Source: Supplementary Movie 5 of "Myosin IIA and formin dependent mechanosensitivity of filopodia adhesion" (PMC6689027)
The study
The authors study filopodia, thin actin-based cell extensions, induced by overexpressing myosin X. They ask how myosin II motors and formins relate to the behaviour of filopodia and their adhesion to a fibronectin-coated surface.

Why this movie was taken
It is one of a set comparing Cos-7 cells (African green monkey, fibroblast-like) that express myosin X alone or with different myosin II constructs. Cos-7 cells naturally make myosin IIB and IIC but not IIA. This live cell expresses mApple-myosin X (red), which is known to concentrate at filopodia tips, and Emerald-myosin IIB heavy chain (green), which reports myosin IIB. No drug treatment is mentioned. Single panel, two colours overlaid, structured illumination microscopy. The printed clock runs from 00:00 to 03:15, read as minutes:seconds; with 40 frames this suggests about 5 s per frame (interval not stated). Scale bar 2 µm.

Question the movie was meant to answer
Where is myosin IIB in the cell relative to the filopodia, and how do both change over time?

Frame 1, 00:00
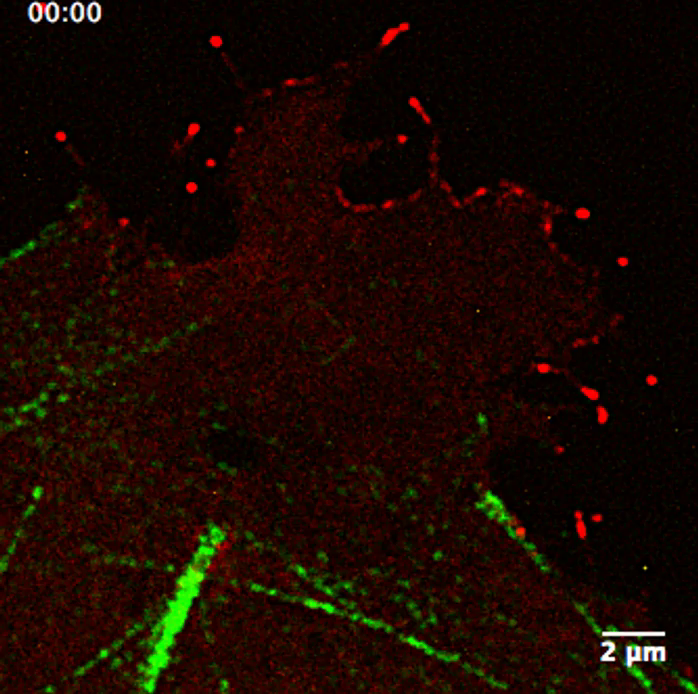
This is the protruding edge of a Cos-7 cell, where two actin motor systems divide the work. Myosin X walks toward the barbed ends of bundled actin, so it gathers at filopodia tips, where in other work it carries integrins that help the tip grip fibronectin. Myosin IIB assembles into bipolar filaments that slide antiparallel actin and tension stress fibres and arcs. Actin grows at the tip, often through formins, while the bundle is drawn rearward. The experiment asks whether myosin II sits where it could pull on filopodia and their adhesions; without IIA, IIB and IIC must supply that force.

At the start, the cell already bears many filopodia. Myosin X caps them as bright spots beyond the margin, several joined to the cell by faint shafts and others apparently isolated because their shafts carry too little myosin X to see. It also beads along the protruding edge, probably at sites where filopodia are starting or fusing with the membrane. Myosin IIB is concentrated behind this zone, in a thick bundle, thinner striated fibres and scattered puncta that are probably small filament clusters. It is sparse in the protruding lobes and undetectable at the tips, but it comes close to filopodia bases in two places: along the concave edge, and on the opposite flank, where a striated fibre runs out to the pointed corner beneath a single filopodium.

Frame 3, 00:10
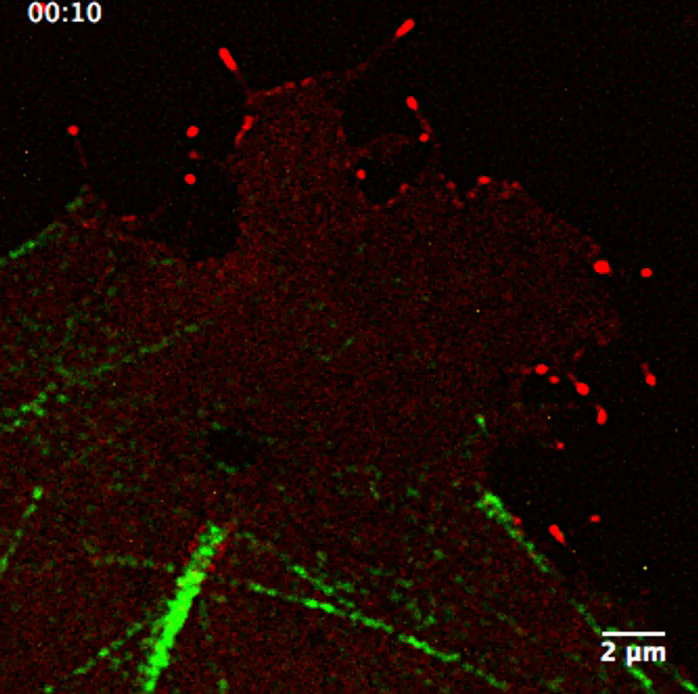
The protruding edge remodels within seconds while the contractile network behind it holds still. On the outward-facing lobe, the membrane advances and flattens a shallow notch, probably through branched actin growth. Nearby, a bright myosin X tip slides about 1.8 µm along the advancing margin and now abuts it, whereas its neighbour moves outward. Sideways travel this fast suggests a weakly anchored filopodium swept along or pivoting, rather than a firmly adherent tip.

In the indentation beside the upper lobe, a thin myosin X-tipped arm reaches toward the neighbouring filopodium, nearly enclosing the gap. Other tips swing or shorten, and one beside the concave edge shifts about 0.8 µm toward the cell, mostly in the last 5 s, while its neighbour stays put.

Myosin IIB keeps its bundles and remains undetectable at the tips. It lines the edge near the inward-moving tip, so it could contribute force there, but tilting or actin retrograde flow could give the same movement.

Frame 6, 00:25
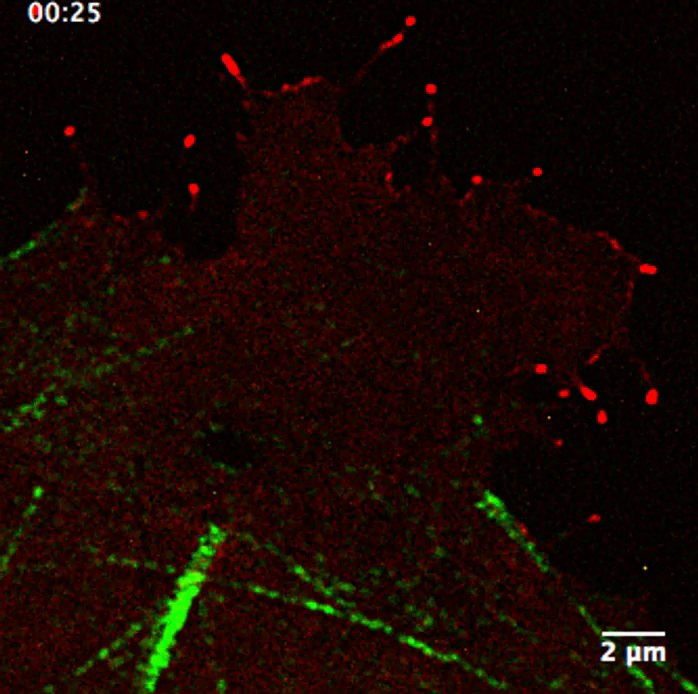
One filopodium beside the concave edge collapses into the cell, the clearest case so far of a tip meeting the myosin IIB zone. Its myosin X cap crosses the IIB-lined margin about 0.9 µm inward in 5 s, appears behind it, then vanishes, while a neighbouring tip stays put. Failed adhesion followed by rearward pull would explain this; IIB is well placed to assist, but shaft shortening or folding over the cell could look similar.

On the outward lobe, the sliding tip travels nearly 2 µm further, then probably merges with the next filopodium, whose tip enlarges. Its outer neighbour barely moves, probably anchored, as the membrane advances to meet it. Nearby, a myosin X bead leaves the edge as a distinct tip, supporting the idea that some beads are initiation sites.

Membrane partly fills the indentation beside the upper lobe. The IIB bundles barely change, and tips remain free of detectable IIB.

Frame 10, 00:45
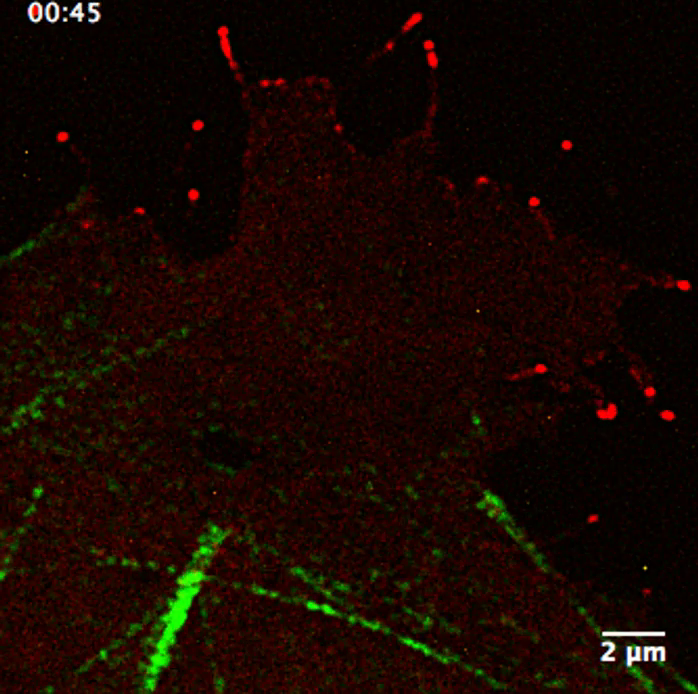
Several filopodia are now lengthening, all where myosin IIB is not detectable, while the protruding membrane reaches its fullest extent and starts to give way. The bead that left the lobe margin moves about 1.3 µm away from the cell, slowing almost to a stop by 00:45, probably as actin assembly loses ground to retrograde flow or the tip meets resistance. The tip the membrane had just reached on the outward lobe, steady until now, jumps about 1 µm in 5 s, then stalls while the membrane beside its base draws back. Beside the upper lobe, a pair of tips advances about 1.3 µm, mostly in the last 10 s.

A bead on the lobe margin becomes a new tip and sweeps nearly 3 µm back along the edge, trailing a short shaft, so sideways movement goes both ways. Below, two tips converge while a large one separates into two, suggesting it held bundled filopodia.

The thick IIB bundle, the IIB edge band and the tip facing that band hold still. IIB proximity alone therefore does not dictate retraction.

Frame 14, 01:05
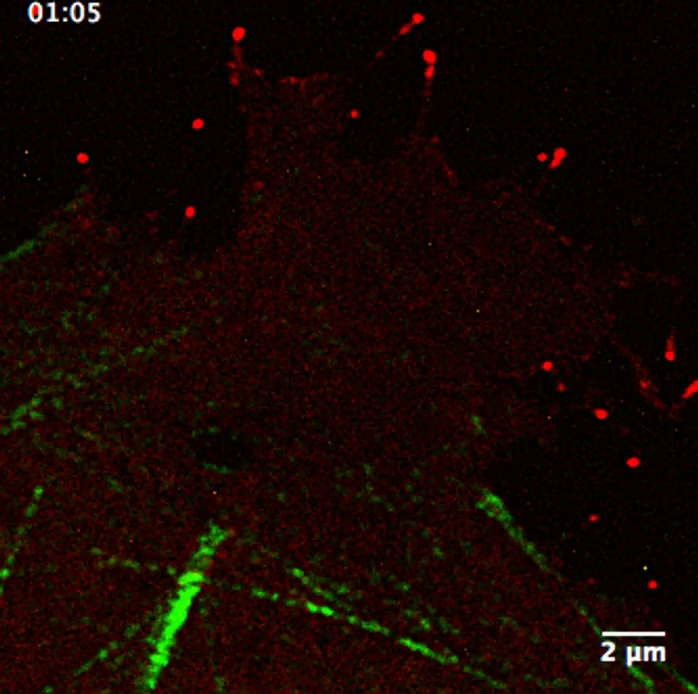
The outward lobe has begun to withdraw, and its filopodia behave as independently anchored units in front of it. Its membrane draws back by roughly 0.3–0.5 µm and dims relative to the cell body, so it is probably thinning or lifting, while several tips stay out on the substrate.

The two tips that had just converged part again: one holds still, probably adherent, while the other moves about 1.8 µm away and gradually slows. Of the divided large tip's daughters, the inner one stays while the outer jumps about 1 µm between 00:55 and 01:00. On the same lobe, another myosin X tip separates into two; one soon disappears, while the other travels about 2.3 µm toward its neighbours before stopping, suggesting a pivot followed by a new hold.

Along the outer margin, a myosin X bead leaves the edge and sweeps about 2 µm to meet a neighbouring filopodium, again feeding tip clustering.

On the opposite side, one tip moves nearly 1 µm toward the end of a IIB-containing fibre, then stalls. IIB could pull through connected actin, but a tip facing the IIB-lined concave edge stays put. The thick IIB bundle and edge band stay fixed, so local assembly, flow and adhesion probably dominate these fast movements, with any IIB force transmitted from behind.

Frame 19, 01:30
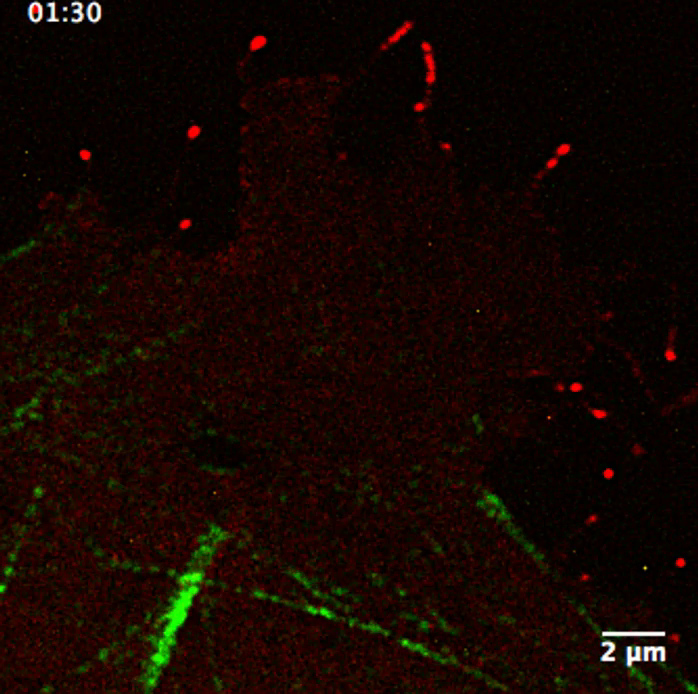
The protruding membrane keeps withdrawing, and the filopodia in front of it meet and part repeatedly. The floor of the indentation beside the upper lobe retreats about 1 µm, reopening the gap that had filled, and the outward lobe draws back about 0.5 µm further.

Myosin X now appears along shafts as well as at tips. An isolated tip beside the upper lobe sweeps about 2 µm in 25 s to a neighbouring shaft, which then carries a curved row of myosin X beads. This could reflect lateral bundling, with myosin X trains moving along the bundle or tips stopping at different heights. Further along, two tips merge, then one steps about 0.6 µm outward, holds, and slips slightly back. On the outward lobe, two more tips join before the brighter moves on; nearby, a bright tip splits from a faint remnant and travels roughly 1 µm in 5 s, probably losing its hold while the remnant stays anchored.

Along the concave edge, a myosin X bead brightens in a gap between IIB-lined stretches of margin, probably an initiation site, while the tip facing the IIB band stays still. The thick IIB bundle and this edge band hold position, but striated IIB fibres on the opposite flank have crept about 0.3 µm toward the cell body since the start, a slow rearward flow. No IIB is detectable at the tips.

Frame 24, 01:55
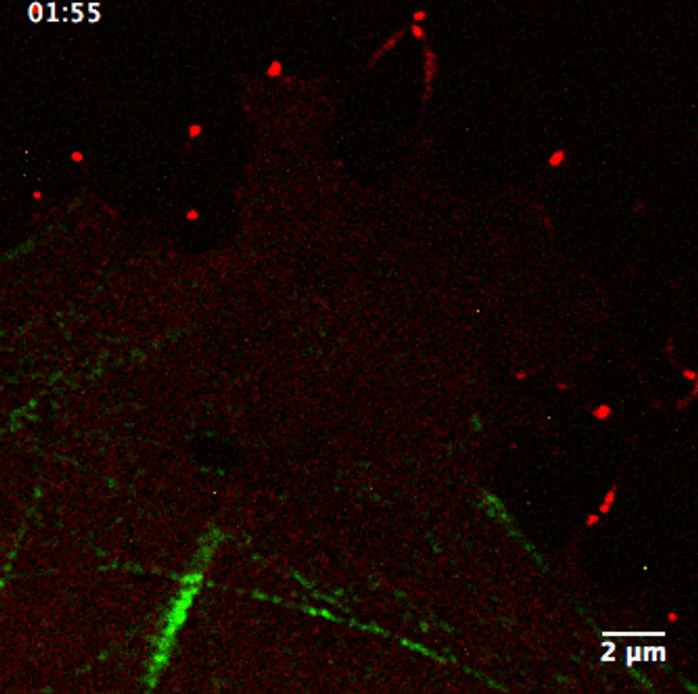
Filopodia are now meeting tip to tip and consolidating their myosin X while the lobes behind them thin. Facing the IIB-lined concave edge, an outer tip swings about 0.8 µm by 01:35 toward the steady filopodium there. The margin bead in the gap between IIB stretches grows out as a third tip, about 0.7 µm by 01:45, so filopodia can extend roughly 1 µm from IIB. It is gone by 01:50, when a myosin X streak runs along the steady filopodium's shaft; by 01:55 the streak has faded and that shaft's tip is brighter. Probably the third filopodium zipped onto its neighbour and myosin X walked outward to the shared end, though both could simply have tilted.

Beside the upper lobe, two filopodia converge into an arch. Their shaft beads fade while two bright tips remain, favouring moving myosin X trains over static stacked tips. On the outward lobe, two tips merge between 01:45 and 01:50.

The upper lobe's tip draws back about 1 µm to the margin with no IIB detectable nearby, so local IIB is not needed for retraction. The lobe itself narrows from the indentation side, and the outward lobe dims relative to the cell body. A bead on the far side sharpens into a new tip. The thick IIB bundle and edge band stay in place.

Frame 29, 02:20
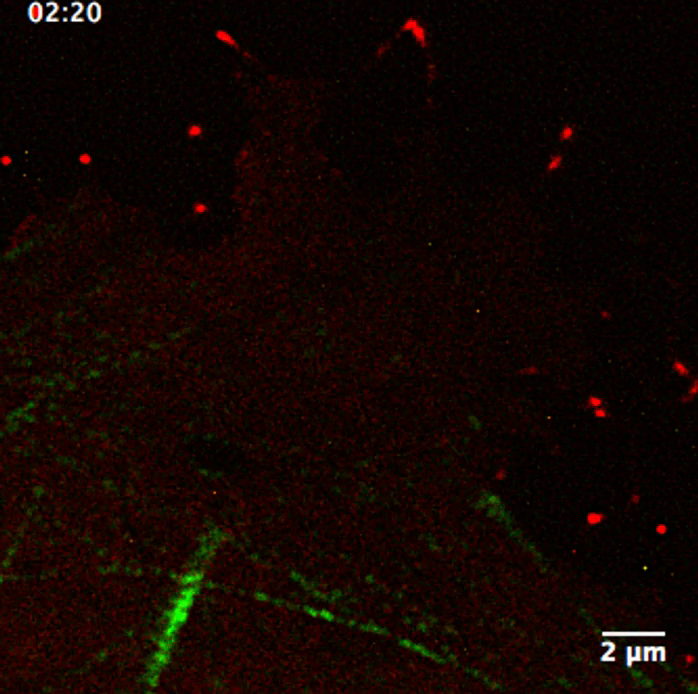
Filopodia reload while their tips fuse and split, and the outward lobe goes on shrinking behind them, roughly 0.8 µm along its outward face. At the upper lobe, myosin X leaves the margin where the filopodium had withdrawn and refills a tip. The bright margin spot stretches outward at 02:00; by 02:05 it has lost about two thirds of its signal and a small tip lies 1.8 µm away along a thin shaft; by 02:15 the spot is nearly gone and the tip is bright. The leading end covers about 1.4 µm in 5 s, roughly 0.28 µm/s. That matches myosin X walking along existing bundles in Cos-7 cells (about 0.25 µm/s) better than filopodium extension (about 0.05 µm/s; PMC5651867), so motors probably ran out along a bundle already there or newly swung into view. Tilting out of focus could still explain the dim moment at 02:05.

Facing the IIB-lined edge, a streaked filopodium meets its neighbour tip to tip; by 02:15 they share one bright spot while the streak behind fades, as if motors had drained toward the junction. Below, a lone tip travels steadily, nearly 3 µm in 25 s (about 0.1 µm/s), about twice that published extension rate, so sweeping is at least as likely as growth.

Two large tips divide, one leaving a near-stationary daughter while its partner advances about 1 µm, supporting separate adhesion within clusters. The thick IIB bundle stays put and tips remain free of detectable IIB.

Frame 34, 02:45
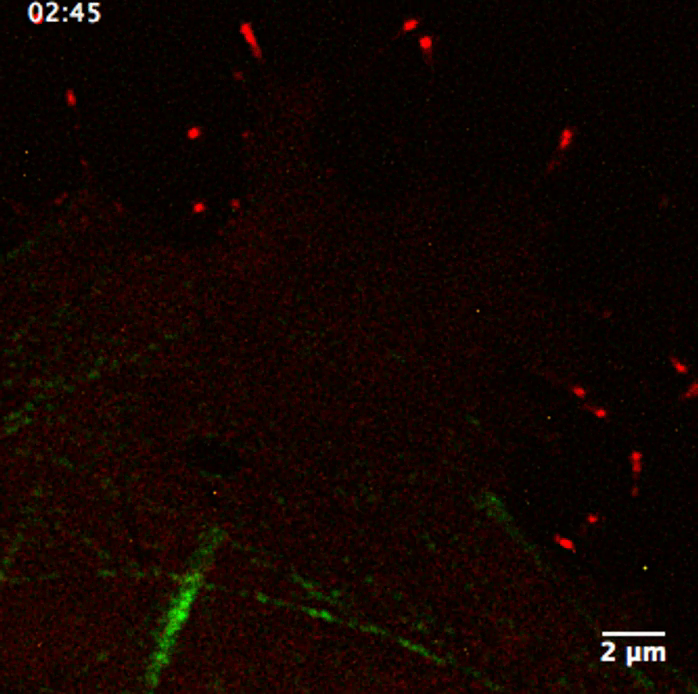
Filopodia are losing and regaining hold, most abruptly facing the IIB-lined concave edge. A large myosin X tip there divides by 02:25; one daughter stays put while the outer neighbour disappears by 02:30, and a streaked shaft appears beyond by 02:35. A bright tip appears near that shaft at 02:40; by 02:45 it, or another like it, lies about 2.3 µm nearer the cell, roughly 1 µm from the IIB margin. If it is one filopodium, such speed suggests lost adhesion and swinging or folding, more than steady actin flow; IIB could add tension from behind, but the neighbouring tip does not follow.

On the outward lobe, a paired tip slips back about 0.6 µm while its partner holds. Across the cell, a tip sweeps outward, dims, then reappears bright, probably after lifting out of focus. Along the outer margin, a rear spot streaks into its leading tip, consistent with myosin X walking outward; these tips stay in place although the membrane behind them has withdrawn, which favours tip anchorage. Beside the upper lobe the joined arch separates, and new beads sharpen along the lobe flank, while the indentation deepens by another 0.6 µm.

The thick IIB bundle and edge band hold their positions, but striated IIB fibres across the cell have by now moved about 0.5 µm rearward. IIB near the margin has dimmed more than IIB in the interior, so bleaching alone may not explain it; filament loss or a lifting edge could add. Tips remain free of detectable IIB.

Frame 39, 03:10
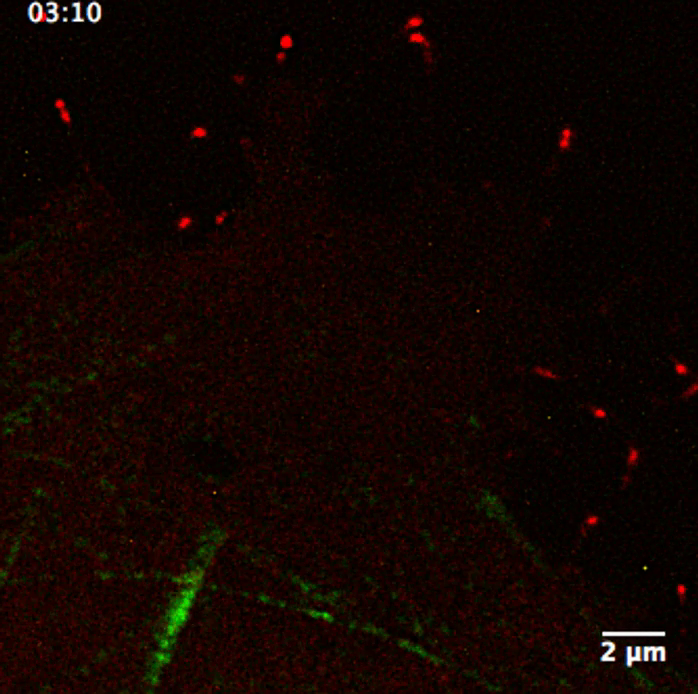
The large filopodium facing the IIB-lined edge now probably collapses onto the cell, a second case of a tip meeting myosin IIB. Its myosin X cap lies on the end of the IIB band at 02:50, moves another 0.9 µm obliquely across the margin by 02:55, through the gap between two IIB-lined stretches, and is almost gone by 03:00. IIB tension could help, but the path has as large a component along the margin as into the cell, as expected of a detached shaft sweeping or folding. The neighbouring tip holds still. By 03:05 another tip is bright about 4.5 µm away, too far to assume it is the same filopodium.

Further along, a rear myosin X spot moves about 1.3 µm toward the cell, fastest between 02:55 and 03:05, while the tip ahead stays fixed. It could be a shorter filopodium retracting beside an anchored one, or motors carried rearward along a shared shaft.

The forward lobe's tip sweeps sideways about 1.3 µm. The lobes stay withdrawn and faint. The thick IIB bundle and edge band keep their places and the striated IIB fibres on the far flank only creep, by about 0.2 µm per minute, so filopodial turnover still outpaces rearrangement of the contractile network.

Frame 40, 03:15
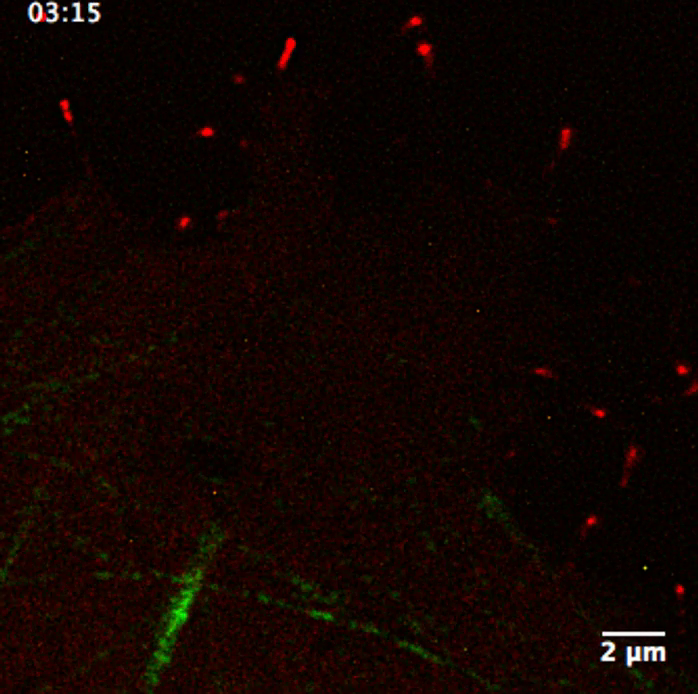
The filopodia end the movie still redistributing myosin X while holding most of their tip positions. On the forward lobe, paired myosin X spots on one filopodium become a continuous streak. Facing the IIB-lined edge, a tip and its rear spot likewise join along a dimmer shaft. Motors spreading or walking between clusters probably explain this, although 5 s sampling cannot give their direction, and tilting could contribute. In another pair, the rear spot slips about 0.4 µm toward the cell while the front one holds, again suggesting separate anchorage. A tip at the indentation margin dims, losing myosin X or leaving focus.

Myosin IIB keeps its thick bundle and edge band, dimmer but in place, with none detectable at tips. Over the whole movie, the lobes advanced, then withdrew and thinned, leaving several tips standing ahead of the membrane, while striated IIB fibres on the far flank slid about 0.5–0.6 µm rearward. IIB therefore sits behind most filopodia and close to a few bases, placed to transmit tension through connected actin. Its position does not predict which filopodia retract, and unlabelled IIC could contribute unseen.

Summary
Myosin X rides bundled actin to filopodia tips, while myosin IIB filaments tension actin behind the protruding edge. Known work links tip extension to actin assembly and tip grip to integrins; neither is labelled here. At 00:00, myosin X capped many filopodia and beaded the margin. The lobes advanced until about 00:25–00:45, partly filling the upper indentation, then withdrew and thinned to the end, leaving several tips standing ahead of the membrane. Filopodia swept, met and parted, and some tips split while one daughter stayed put (00:50–01:05). Shaft beads appeared around 01:30 and faded as bright tips remained (01:55). At the upper lobe, a tip drew back by 01:55; its myosin X then left the margin and refilled a tip about 2 µm out (02:00–02:15), at a speed close to motor walking. Two filopodia facing the IIB-lined concave edge probably collapsed onto the cell (00:10–00:25 and 02:50–03:00). The thick IIB bundle and edge band kept their positions, while striated IIB fibres on the far flank slid about 0.5–0.6 µm rearward. Filopodia therefore turned over within seconds in front of a contractile network that moved over minutes, their local balance probably set by assembly, flow and adhesion.

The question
The movie answers location fairly clearly and the relationship over time only partly. Myosin IIB occupies a thick bundle, striated fibres and puncta behind the protrusions, lines the concave edge near some filopodia bases, and runs to a pointed corner beneath a filopodium on the far flank; it is undetectable at myosin X tips (00:00, 00:45, 03:15). Filopodia change constantly, whereas IIB stays fixed or creeps rearward by about 0.2 µm per minute. IIB dims throughout, to about a third in the interior and a fifth to a quarter at the concave margin by 03:15. Much of this is probably bleaching, but the excess loss at the margin could mean filament loss or a lifting edge, and late absence is weaker evidence. Collapses occur near IIB (00:25, 02:50–03:00), but extension about 1 µm from it (01:30–01:45) and retraction over 4 µm away (01:55) show no simple dependence. Causation, adhesion and unlabelled IIC remain untested.

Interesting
First, one tip facing the IIB-lined edge barely moves from 00:00 to 03:15 while neighbours collapse or vanish, and tips on the outer margin stay put as the membrane behind them withdraws. Stable adhesion could hold them against tension. The immobility is clear; its cause is a guess. Imaging integrin or talin with traction sensors, then cutting the shaft or inhibiting myosin II, would test this.

Second, myosin X seems to move in bulk between clusters: a shaft streak gives way to a brighter tip at 01:50–01:55, and a margin spot empties as a distant tip fills at 02:00–02:15. Motors may walk along existing bundles, including after filopodia zip together. I am moderately confident of the transfer, less so of zippering, because tilting could mimic it. Faster volumetric imaging with labelled actin and fascin, plus photoactivated myosin X, would show it.

Third, myosin X beads line the lobe margins at 00:00 but are largely gone by about 02:00, even relative to the dimming cell body, as the lobes withdraw. Initiation sites may be lost when protrusion stops, or a lifting margin may leave focus. Confidence is moderate for the loss and low for its cause. Imaging an actin assembly marker with margin beads, in focus through depth, would distinguish these.

